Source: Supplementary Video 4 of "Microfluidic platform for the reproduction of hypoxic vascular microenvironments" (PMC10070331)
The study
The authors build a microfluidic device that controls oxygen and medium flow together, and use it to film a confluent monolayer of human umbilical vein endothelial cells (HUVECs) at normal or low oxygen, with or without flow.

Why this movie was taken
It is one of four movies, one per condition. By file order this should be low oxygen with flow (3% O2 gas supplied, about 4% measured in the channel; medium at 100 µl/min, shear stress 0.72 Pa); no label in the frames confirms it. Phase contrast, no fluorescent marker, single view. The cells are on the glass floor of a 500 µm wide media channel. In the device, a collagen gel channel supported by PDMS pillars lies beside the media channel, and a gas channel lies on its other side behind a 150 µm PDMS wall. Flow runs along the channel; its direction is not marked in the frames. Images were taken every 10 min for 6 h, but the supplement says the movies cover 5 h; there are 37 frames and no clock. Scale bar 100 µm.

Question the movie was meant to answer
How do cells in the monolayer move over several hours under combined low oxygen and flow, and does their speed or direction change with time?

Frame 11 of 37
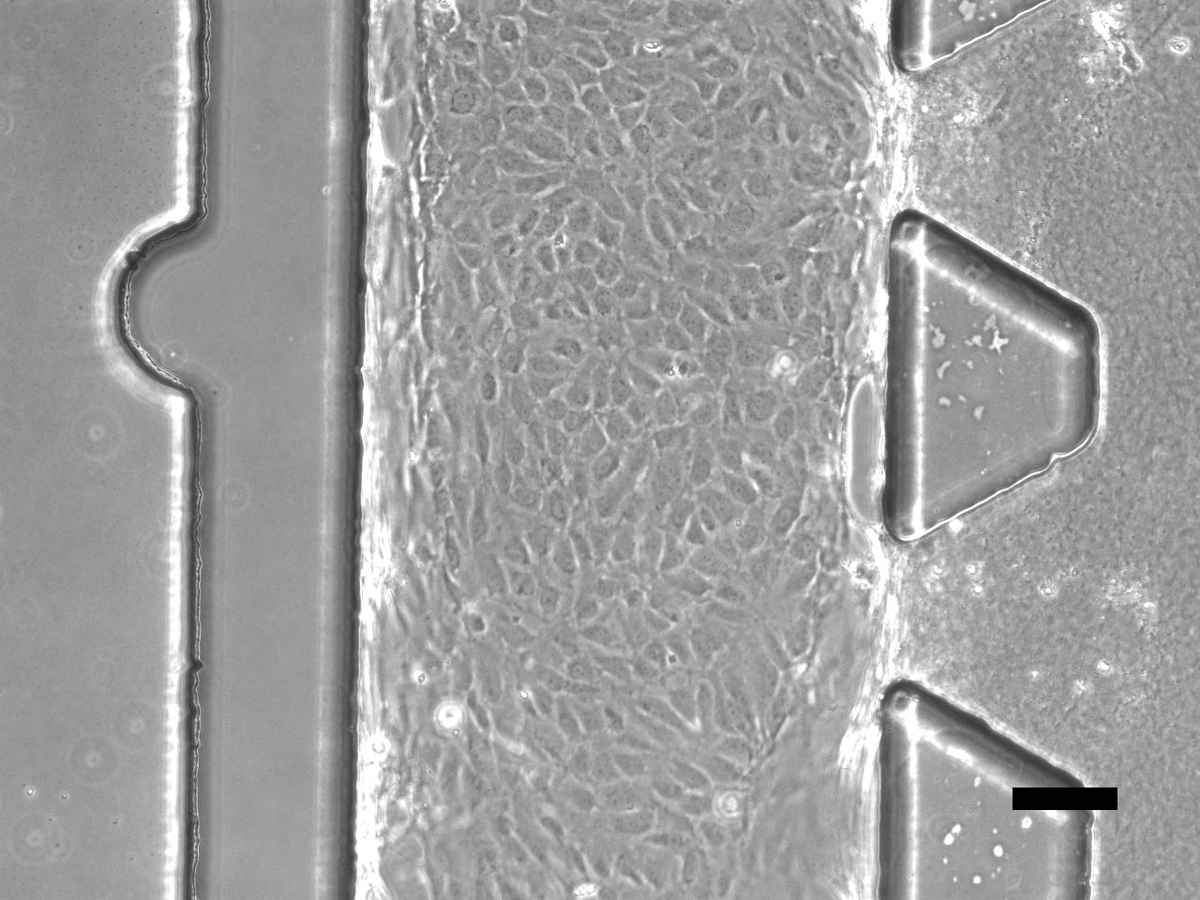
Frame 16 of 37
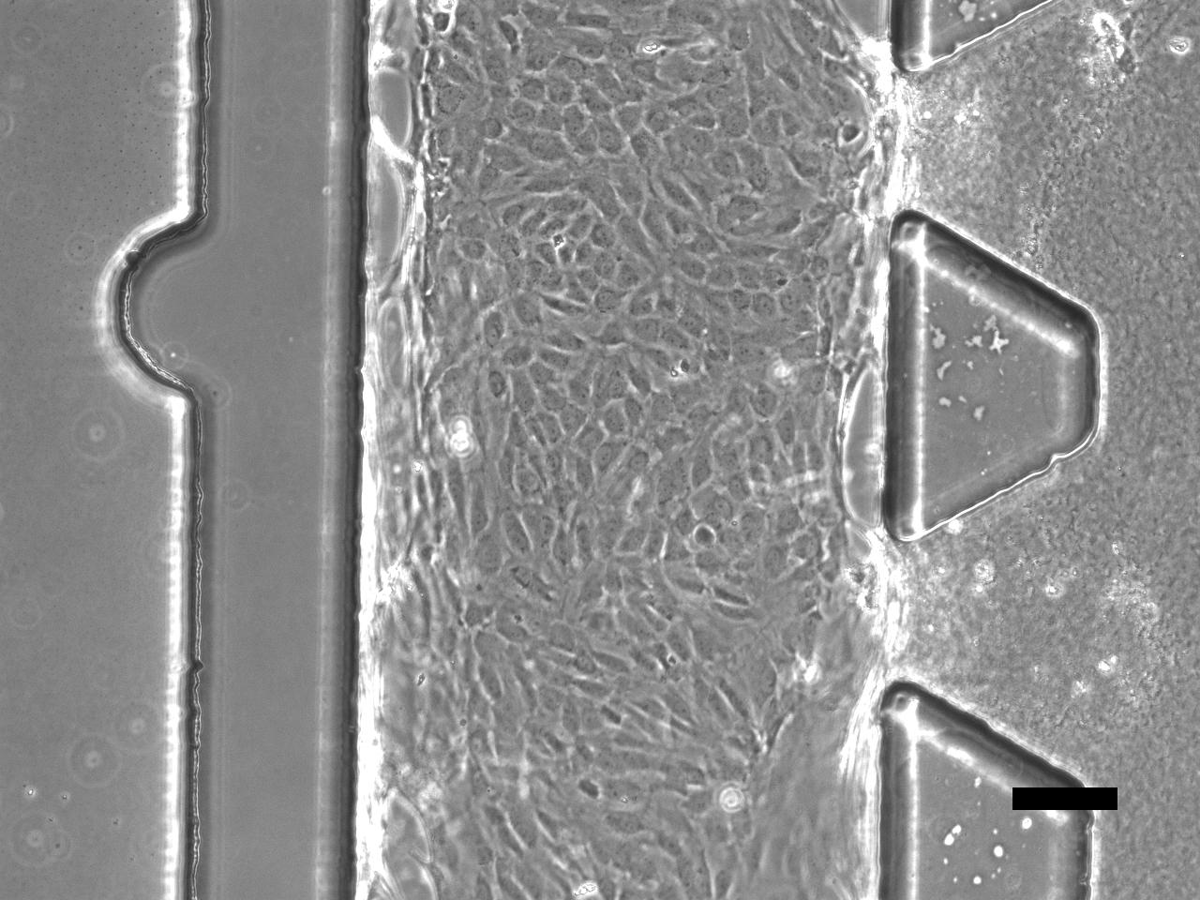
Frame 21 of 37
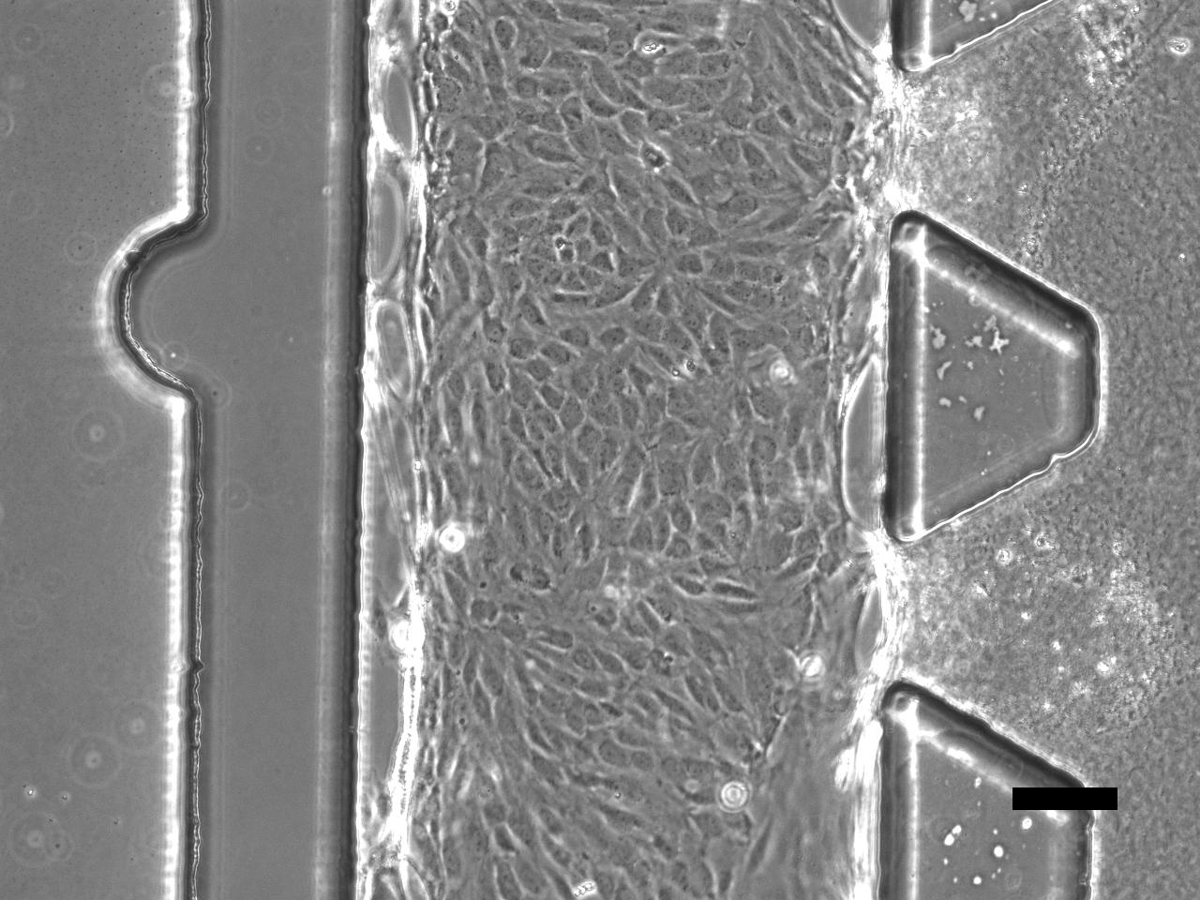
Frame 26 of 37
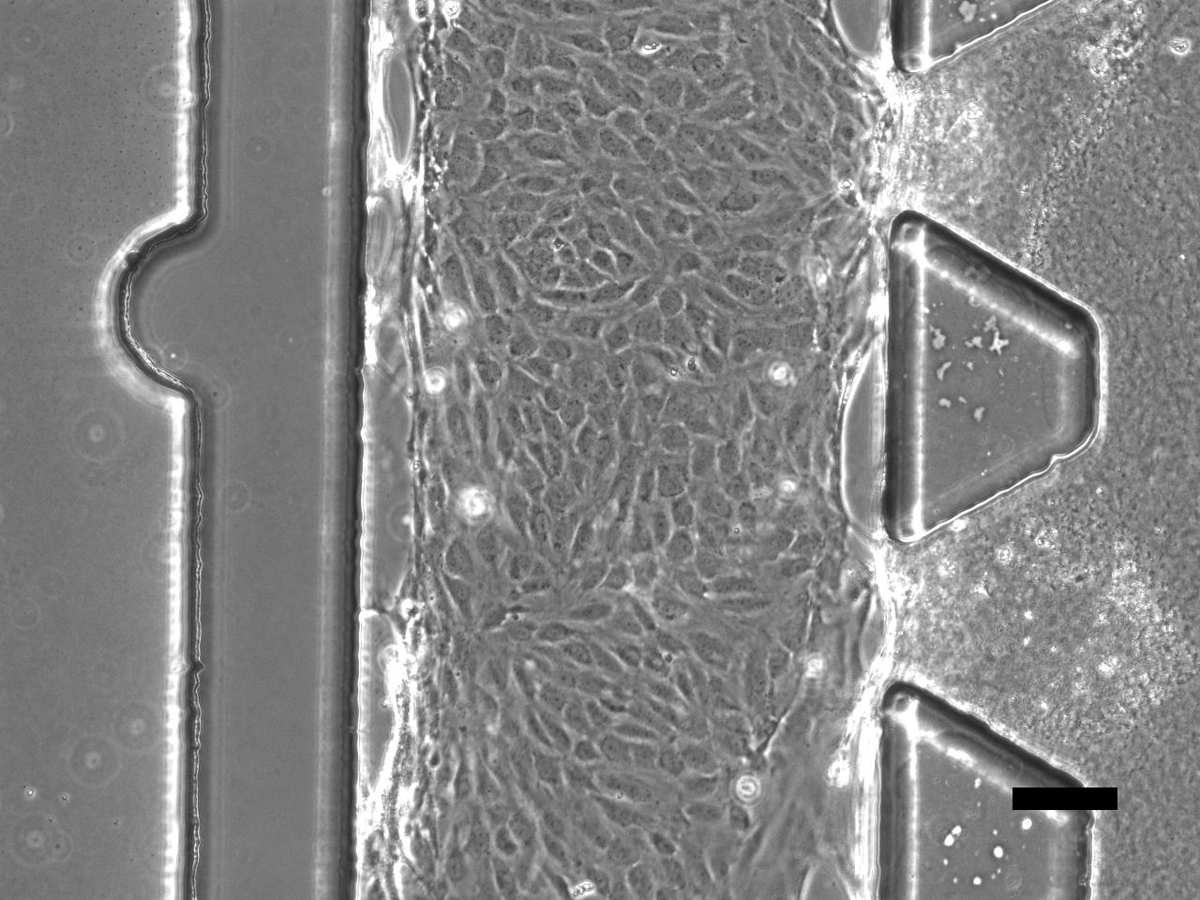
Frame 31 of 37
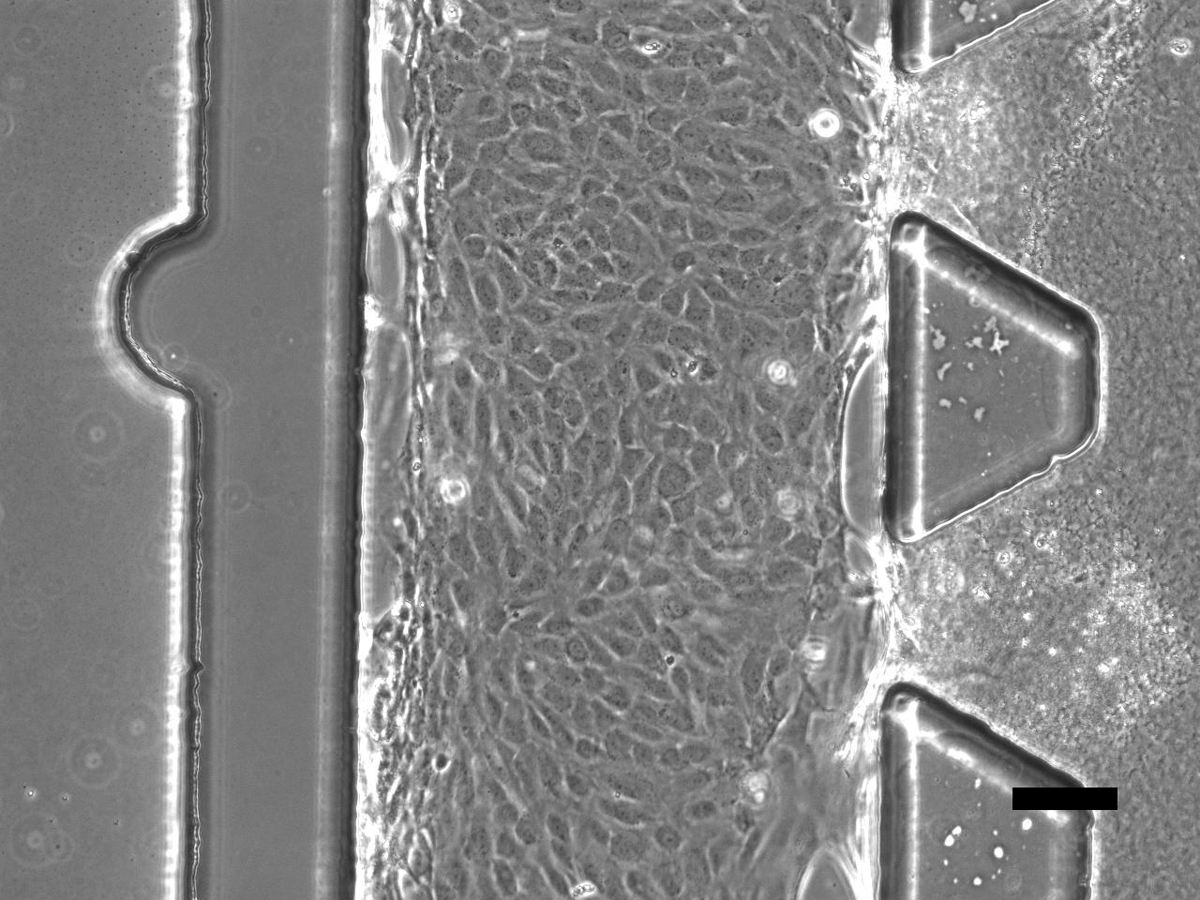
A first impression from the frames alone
One wall site seems to act as a lasting anchor that survives the peel and later limits repair. Seen: a bright node lies at the wall here before the peel, and slender cells fan from it (clear in frames 8-17). When the edge peels at frame 18, a strand still reaches the wall at about this level and divides the two spaces. A thin strand meets the wall at about the same level in frames 25-28. The re-covered stretch then ends near this level from about frame 29 to 34, before creeping further up. Inference: an adhesive patch or wall defect may set where peels stop and where re-adhesion starts. Continuity of the same material is not proven.

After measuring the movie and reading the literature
Repair edge stops near a surviving cell bridge
In one peel in one movie, the edge of a vessel-lining cell sheet came off a channel wall but left a cell bridge behind, and the re-covered part later ended beside that bridge; whether the bright knot seen there before the peel was the same anchor could not be established.

First, what could not be shown. This is one peel in one movie. Following material from the early node through the peel failed (block-match correlation 0.39-0.60 at frames 17-18). The test linking lasting contacts to wall kinks was not significant (p = 0.075, four contacts chosen by eye). No adhesion stain or force measurement exists, so cause and mechanism are untested.

The later half of the first reader's story is there. Between frames 17 and 18 the sheet edge comes off the gas-channel wall above and below a surviving piece of tissue. Close up this is an elongated cell on the floor beside the wall, joined to the sheet. It separates the two bare stretches in 8 of 8 frames (18-25), centred at y 613 (SD 8 px). A thin strand meets the wall at y 610-613 in 4 of 4 frames (25-28), by eye. The lower stretch is then re-covered by about frame 29; the two detectors disagree on the exact frame. In 8 of 8 frames (27-34) the covered part ends at y 582-599, matching the bridge's upper margin (577-601), before creeping up.

The early node is less clear. Its centroid moves from about 550 to 578 before the peel, so it is not a fixed wall mark, and its centre lies 35-63 px above the bridge's centre. But it is broad and overlaps the bridge's upper part, and its last centroid is only 4-21 px from the later repair edge. Its distance from the bridge would arise by chance 27-43% of the time. A common anchor is therefore neither shown nor excluded.

The wall has a repeatable ledge 2 px from the bridge, but also 15 other inward kinks; the sharpest two hold nothing, and other contacts persist elsewhere.

My reading is that a surviving bridge divided the gap and the lower compartment closed up to it (inference). That makes strand and repair edge one piece of evidence. Whether the bridge actually limited repair is untested.

None of the 3 other movies repeats the sequence. The normal-oxygen flow movie has bare wall strips and a lasting contact; the static movies, sampled at five frames each, offer no comparable peel. The source text passages and figures I read do not mention it. The nearest paper opened, PMC4309897, shows anchored tissue spanning non-adherent gaps; only the setting here is new.

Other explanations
1. The node is the same anchor carried through the peel (about 25%). For: it was moving down toward the bridge, overlaps its upper part, and its last centroid is near the repair edge. Against: it was not stationary; centres are 35-63 px apart; chance closeness 27-43%; identity lost between frames 17 and 18.
2. A wall defect or adhesive patch holds the site (about 15%, can overlap with 1). For: repeatable ledge 2 px from the bridge. Against: 16 kinks, single-site chance 0.11, four-contact p = 0.075, sharpest kinks hold nothing, other contacts persist elsewhere, and the bridge cell body is spread on the floor.
3. Bridge and repair edge merely coincide (about 8%). Against: the bridge is followed by eye from frame 18 to 28 and adjoins the edge.
4. Imaging artefact (under 3%). Drift under 3 px and smooth brightness loss, normalised; but the bare detectors have false positives before the peel, so the peel rests on the images as well.

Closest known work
Nearest opened: PMC4309897 (passages). Keratinocyte sheets close designed non-adherent gaps using suspended tissue and contractile cables partly attached to the substrate. Same: a gap in a sheet spanned by tissue still anchored in places. Different: other cell type, deliberate non-adhesive patches, no peel from a side wall, no flow. It cites Vedula et al. 2014 on suspended epithelial bridges (searched in a check, not found, not opened). What is left as new is only the setting: one endothelial edge peeling from a PDMS wall under flow and its re-covered part ending at a surviving bridge.
Not opened, abstracts only: PMC6398478 (MDCK monolayers detach from alginate tubes by contractile stress); PMC7008250 (integrin focal anchorage in neural tube zippering, a check, conceptual resemblance); PMC10908842 and PMC8475594 (endothelial collective migration under altered oxygen).

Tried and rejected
Texture-based node tracker: locked onto other bright material; brightness centroid used instead. Block matching for continuity: correlations 0.39-0.60 at frames 17-18. Specks as material markers: more than one, identity not secure. Wall-kink test: p = 0.075, contacts chosen by eye, four sites only. Bare detector of a check: false positive in frame 17 and closes the lower gap earlier than a check and the images do, so its closing time was dropped. Its edge estimate at x 388-414 was too noisy, while at x 374-388 it gave 580-615 in 20 of 20 frames 18-37. Video 3 wall kymograph: no usable automatic boundaries.

